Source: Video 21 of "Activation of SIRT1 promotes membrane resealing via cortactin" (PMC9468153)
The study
The authors injure the plasma membrane of cultured muscle cells with a laser, follow the cells live, and test whether the deacetylase SIRT1, its activator resveratrol and the actin-binding protein cortactin have a role in membrane resealing.

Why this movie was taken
It belongs to a pair comparing C2C12 mouse myoblasts given control siRNA or cortactin (Cttn) siRNA for 48 h. From the order in the text this is most likely the Cttn siRNA movie, but the file has no label. Green is FM 1-43, a membrane-impermeable dye in the medium; its signal inside a cell is used to measure dye entry through a damaged membrane. Single confocal view, 100x objective. A 405 nm laser is aimed at a 1 x 1 µm area on a concave free cell edge, in 15 pulses over about 20 s. By the methods, images are taken every 5 s for 20 s before injury, around the pulses, then every 5 s for 4 min. No clock, injury mark or scale bar is seen in the frames supplied.

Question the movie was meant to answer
After laser injury of a cell treated with cortactin siRNA, does FM 1-43 signal in that cell change, where, and over what time?

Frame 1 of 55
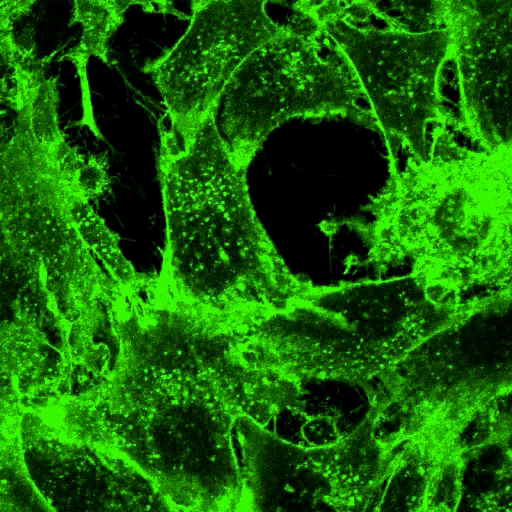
These C2C12 myoblasts, mononucleated muscle precursors, are still intact: their plasma membranes keep FM 1-43 out of the cytosol. The dye fluoresces weakly in water and strongly once inserted in lipid, so it outlines cell edges, contacts and thin retraction fibres, while cell-free gaps stay dark. The puncta inside many cells are probably endosomes that took up stained surface membrane, so they need not mean damage; the surrounding cytoplasm and the likely nuclear regions remain dim. The very bright, shaggy cell beside the central gap probably carries many folds and microvilli or is rounded up, packing more membrane into the optical section, though prior damage can't be excluded from one frame.

A laser hole would let in calcium and dye, and FM 1-43 would then light up internal membranes from the wound inward. In other work, calcium triggers vesicle fusion, annexin recruitment and cortical actin remodelling that close such holes within tens of seconds to minutes. Cortactin stabilises Arp2/3-branched actin, so its loss, if this is the knockdown movie, might slow resealing and prolong dye entry. The smooth concave edges bordering the central gap are plausible targets, but no cell yet shows a local dye influx; this is the baseline.

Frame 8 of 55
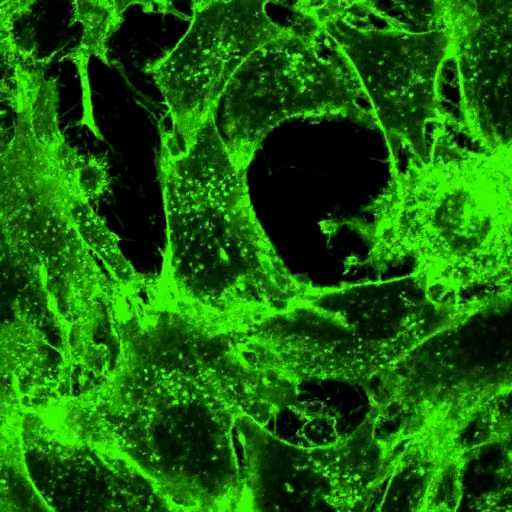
The cell forming the concave left wall of the central gap is probably the injured one, and dye is just beginning to enter it. A small patch of FM 1-43 first brightens at its free edge in frame 6, is clear in frame 7 and by frame 8 extends as a faint haze into the adjacent cytoplasm, while the rest of that cell and its neighbours stay near baseline. That placement fits a laser hole: dye crossing it would meet internal membranes first, and become fluorescent, close to the breach. Compression blurs the patch's borders, so endocytosis or a local edge fold is still possible; continued inward spread would settle it.

Through frame 5 the edge showed no local brightening, consistent with an intact barrier and with the roughly 20 s of imaging before injury that the methods describe. Calcium is presumably entering by the same route and starting repair, but neither calcium nor actin is labelled here. It is too early to judge resealing or any cortactin effect.

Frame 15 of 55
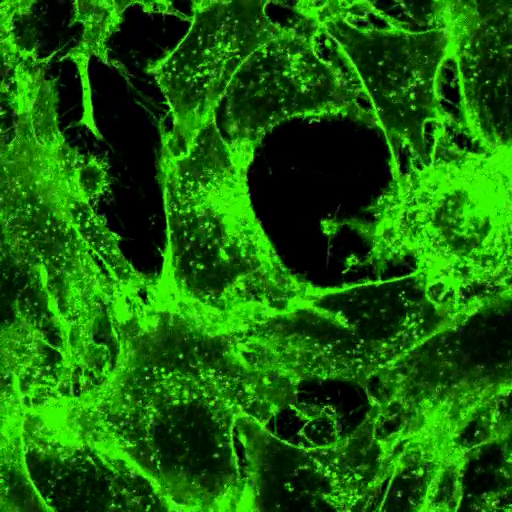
The cell on the left wall of the central gap is now clearly taking up FM 1-43, which makes it very probably the injured one and argues against the endocytosis or edge fold considered earlier. The membranes next to the breach load first and are already slowing by about frame 11, while the stained area keeps widening at a nearly steady pace. By frame 15 a dense patch reaches a little over halfway across the cell, swallowing some of the puncta. Neighbouring cells stay near baseline, so the breach is confined to this cell.

The dye probably crosses the hole and is captured by nearby ER, mitochondrial and vesicle membranes, which would explain a dense, ragged front rather than an even cytosolic glow. Vesicles gathering at the wound could add signal. The cell's far side and lower interior remain dim, and its edge neither retracts nor collapses.

The patch is still growing at frame 15, so there is no sign yet of complete resealing, though its brightest part is near saturation. Any cortactin effect needs the control movie.

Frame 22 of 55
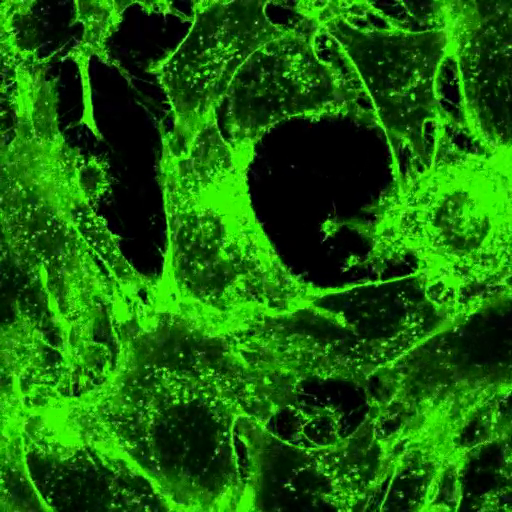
The injured cell is still loading FM 1-43 as fast as in the previous interval, so its membrane has probably not resealed. The solid patch at the free edge enlarges only modestly, but a paler, granular staining runs ahead of it. It crosses the cell to the border opposite the wound by about frame 22, and it also extends into the lobe above the patch and along the wall below it. This is a travelling front: membranes beside the breach are nearly filled, so further dye probably passes on to membranes deeper in the cell. Dye already inside may also be redistributing among them.

Staining now borders a dim oval deeper in the cell more clearly. That is probably the nucleus, with dye reaching the surrounding ER and nuclear envelope; its interior has little membrane to make FM 1-43 fluoresce, so its dimness doesn't mean dye is excluded.

The free edge holds its concave shape and neighbours show no matching rise, which argues against cell collapse or general dye loading. Saturation hides further gain in the core, so the front and the dimmer cytoplasm are better guides to whether entry is slowing, and they show no slowing yet.

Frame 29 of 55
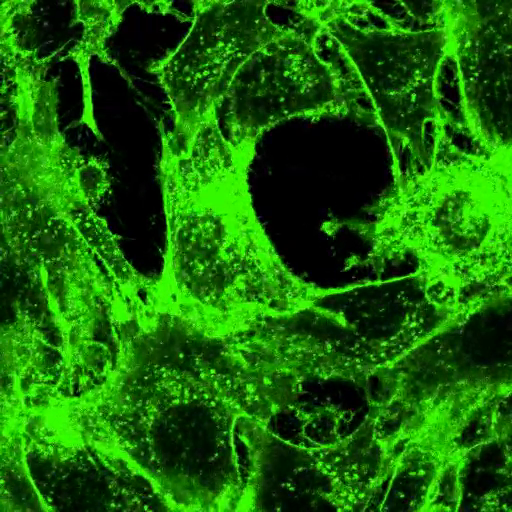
The injured cell is still gaining FM 1-43, at about two thirds of the previous interval's pace. The solid patch at its free edge barely expands, so nearly all the gain is now deep in the cell: along the border opposite the wound, in the lobe above the patch and around and below the probable nucleus, where the cytoplasm fills with finer, granular staining. The probable nucleus stands out more clearly against this stained surround, with puncta that may be vesicles lying above or below it.

This is the first slowing of the rise. It could mean the hole has narrowed and a smaller leak persists, or that it has closed and dye already inside is passing between ER, vesicle and other membranes. FM 1-43 binds membranes reversibly, so spread alone cannot prove continuing entry, and saturation hides any gain in the core.

The free edge keeps its concave shape, with no visible bleb or retraction, so the cell has not collapsed. A held edge is not evidence of repair, though: in other work on C2C12 myoblasts, control cells built a large convex membrane patch over the wound, while poorly resealing cells kept a concave edge [PMC6594621]. Neighbours remain near their earlier levels, which argues against general dye loading. Complete resealing is not yet shown; a true plateau in the peripheral cytoplasm would be stronger evidence.

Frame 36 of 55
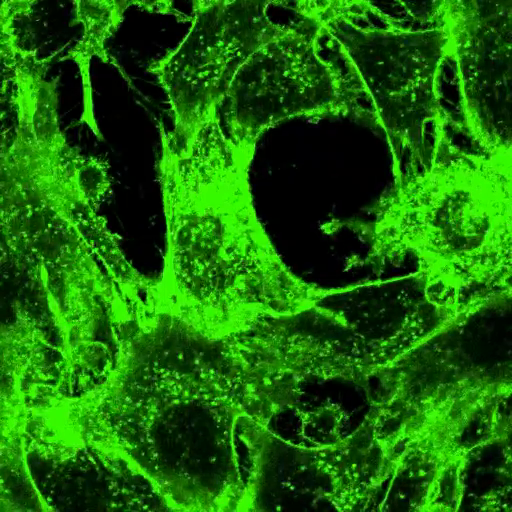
The injured cell has not reached a plateau: FM 1-43 keeps building up in its cytoplasm, more slowly than in the previous interval and with no new burst. Granular staining thickens toward the border opposite the wound, in the lobe above the solid patch and beside and below the probable nucleus. The patch itself grows only a little, so most of the visible gain is now away from the wound. All cells look crisper from frame 31, a change in the recording rather than in this cell.

That pattern fits dye passing between ER, vesicle and other internal membranes, fed either by a small remaining leak or only by dye already inside. If frames are 5 s apart, as the methods suggest, staining has been rising for over two minutes. Such a long rise would be compatible with slow resealing, but this cell alone cannot tie it to cortactin loss.

The free edge still holds its shape and neighbours show no comparable sustained rise, so the injury remains confined to a cell that stays attached and spread.

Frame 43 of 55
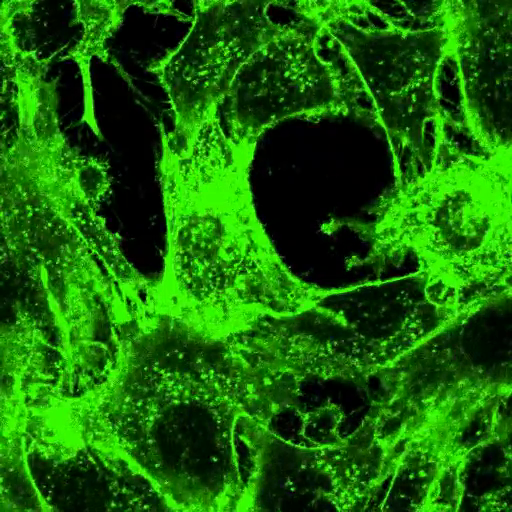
The injured cell is approaching a plateau in FM 1-43 signal, though it has not reached one. The solid patch keeps nearly the same extent, and the cytoplasm between it and the probable nucleus is also nearly level. The remaining gain is small but sustained in the parts that filled last: the lobe above the patch, the border opposite the wound, the cytoplasm around and below the probable nucleus, and the cell's base.

That order fits dye still moving outward from the wound side into membranes with free binding sites, while the breach has narrowed or closed. Internal membranes near dye saturation, or a clipped signal in the patch, could produce the same levelling while a leak persists. Because the dimmer cytoplasm also slows, clipping alone is an unlikely explanation.

The cell stays spread with its concave edge intact, and neighbours show no sustained rise. Resealing is therefore plausible but unproven, and whether it is delayed by cortactin loss needs the control movie's time course.

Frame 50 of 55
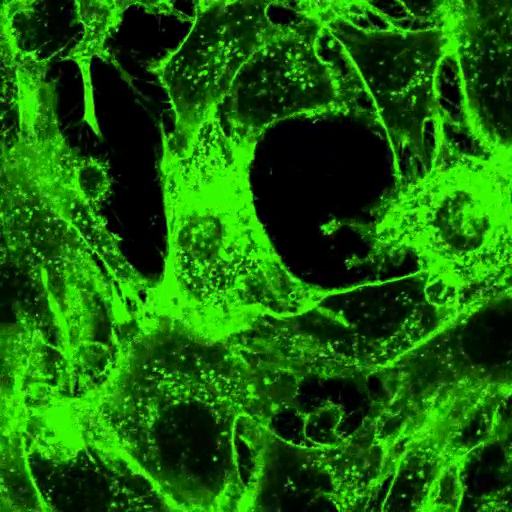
The injured cell is close to a plateau, but FM 1-43 still creeps up in its last-filled parts: the lobe above the solid patch, the cytoplasm over and around the lower part of the probable nucleus, and the base of the cell. The patch and the cytoplasm between it and the nucleus have stopped gaining visibly. The sharper nuclear outline probably reflects dye in the nuclear envelope and adjoining ER; spots within it could be envelope folds or vesicles above or below, so they do not show that dye entered the nucleoplasm.

Such a small gain over roughly 35 s, if frames are 5 s apart, fits dye exchanging among internal membranes after closure, or a much-reduced leak; these frames cannot separate the two. The concave edge holds. The injured cell's thin lower corner and the neighbours above and below the gap now dim, while other cells do not. That is probably a small change of focus rather than dye leaving the cells, but it makes the levelling harder to read as resealing. In the neighbour below, puncta also shift, which probably reflects endosome movement rather than dye entry through a wound.

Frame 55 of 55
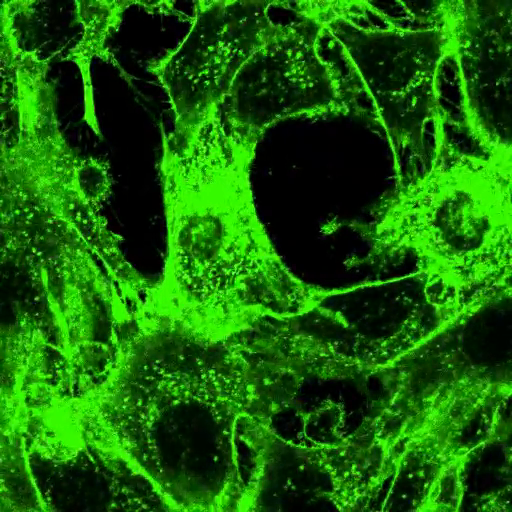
The injured cell ends the movie very near a plateau in FM 1-43. The solid patch at its free edge and the border opposite the wound barely change, with slight gains left only in the upper lobe, over the probable nucleus and at the base. The lower corner and the neighbours above and below continue to dim, probably from a focus change, so the last part of the levelling is uncertain. The neighbours show no rise, so their membranes still appear to exclude the dye.

Over the whole movie, dye enters one cell at its concave edge from frame 6, accumulates at a nearly steady pace until about frame 22, crosses to the opposite border by then, and slows to roughly a tenth of that pace by the end, over roughly four minutes if frames are 5 s apart. In other work on injured myoblasts, a plateau in FM 1-43 is read as repair and an unabated rise as failure [PMC7432481]. By that reading the breach probably closed or narrowed late, though saturated signal in the patch and filled membrane binding sites could hide a small leak. The cell keeps its spread shape, so it survives the recording without visible collapse, and its edge stays concave with no bulging patch. The prolonged rise would fit slow resealing after cortactin loss, but only the control movie and replicate cells can test that.

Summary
An intact myoblast plasma membrane keeps FM 1-43 at the surface and in endocytic vesicles. A hole lets the dye reach internal membranes, where it fluoresces. Here one cell, on the concave left wall of the central gap, shows this entry. Its edge brightens from frame 6, after five level frames that match the imaging before injury. Membranes beside the breach load within a few frames; the cell as a whole then gains dye at a nearly steady pace until about frame 22, when staining reaches the opposite border. The rise slows from there, stepwise, to about a tenth of its early pace by frames 50 to 55. Half of the final gain is present by frame 20, about 70 s after entry began if frames are 5 s apart.

The slowing fits a narrowed or closed breach with dye exchanging among internal membranes, but binding-site and detector saturation could also contribute. From about frame 43 some neighbours and the cell's lower corner dim, probably from a focus change, so the end of the curve is the least certain part. The cell stays spread and attached. Calcium, actin and repair proteins were not labelled, so their actions are inferred from other work.

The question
Yes, FM 1-43 signal changes in the probably injured cell. It begins at the free edge at frame 6, forms a dense patch by frame 15, reaches the opposite border by frame 22, surrounds the probable nucleus by frame 29 and fills most of the cytoplasm by frames 43 to 55. The rise lasts about four minutes, with about three quarters of it by frame 29. Neighbours show no comparable rise.

The movie answers where and when clearly, although the injured cell is identified only from its dye entry. It answers whether the membrane reseals only partly, because continued filling could be leak or redistribution.

Supplementary Video 20, which seems to be the paired control but is also unlabelled, helps. Its cell also brightens at a concave edge and is still rising slowly at the end, so the rise there is not shorter. What differs is where the dye goes: the deeper cytoplasm gains roughly half as much as here, and the brightest signal stays in a narrow band at the wounded edge. One cell each, on a clipped scale, cannot establish that cortactin loss is the cause.

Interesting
The wounded edge here stays smooth and concave while dye fills the cell; in Video 20 a bright band thickens along the wound. In earlier C2C12 work, vesicles in control cells gathered and fused into a convex patch, while SIRT1 inhibition left a concave edge and more dye uptake [PMC6594621]. Cortactin stabilises Arp2/3 actin branches [PMC11102864], so its loss might hinder such a patch. Confidence is moderate for the difference between the two cells, low for the cause; labelled actin and dysferlin vesicles in replicate cells would test it.

The shaggy cell across the gap is heavily stained from frame 1, with a dim nuclear region, much like the injured cell at frame 55. It may have been damaged earlier, rather than simply having many surface folds. Confidence is low to moderate; a viability dye and a z-stack before injury would test this.

Spots and a rim become distinct in the injured cell's nuclear region by frames 43 to 55. They could be stained nuclear-envelope folds, or vesicles above or below. Nuclear outlines also sharpen in some other cells, so focus drift may contribute. Confidence is low; a lamin or ER marker with z-stacks would separate these.

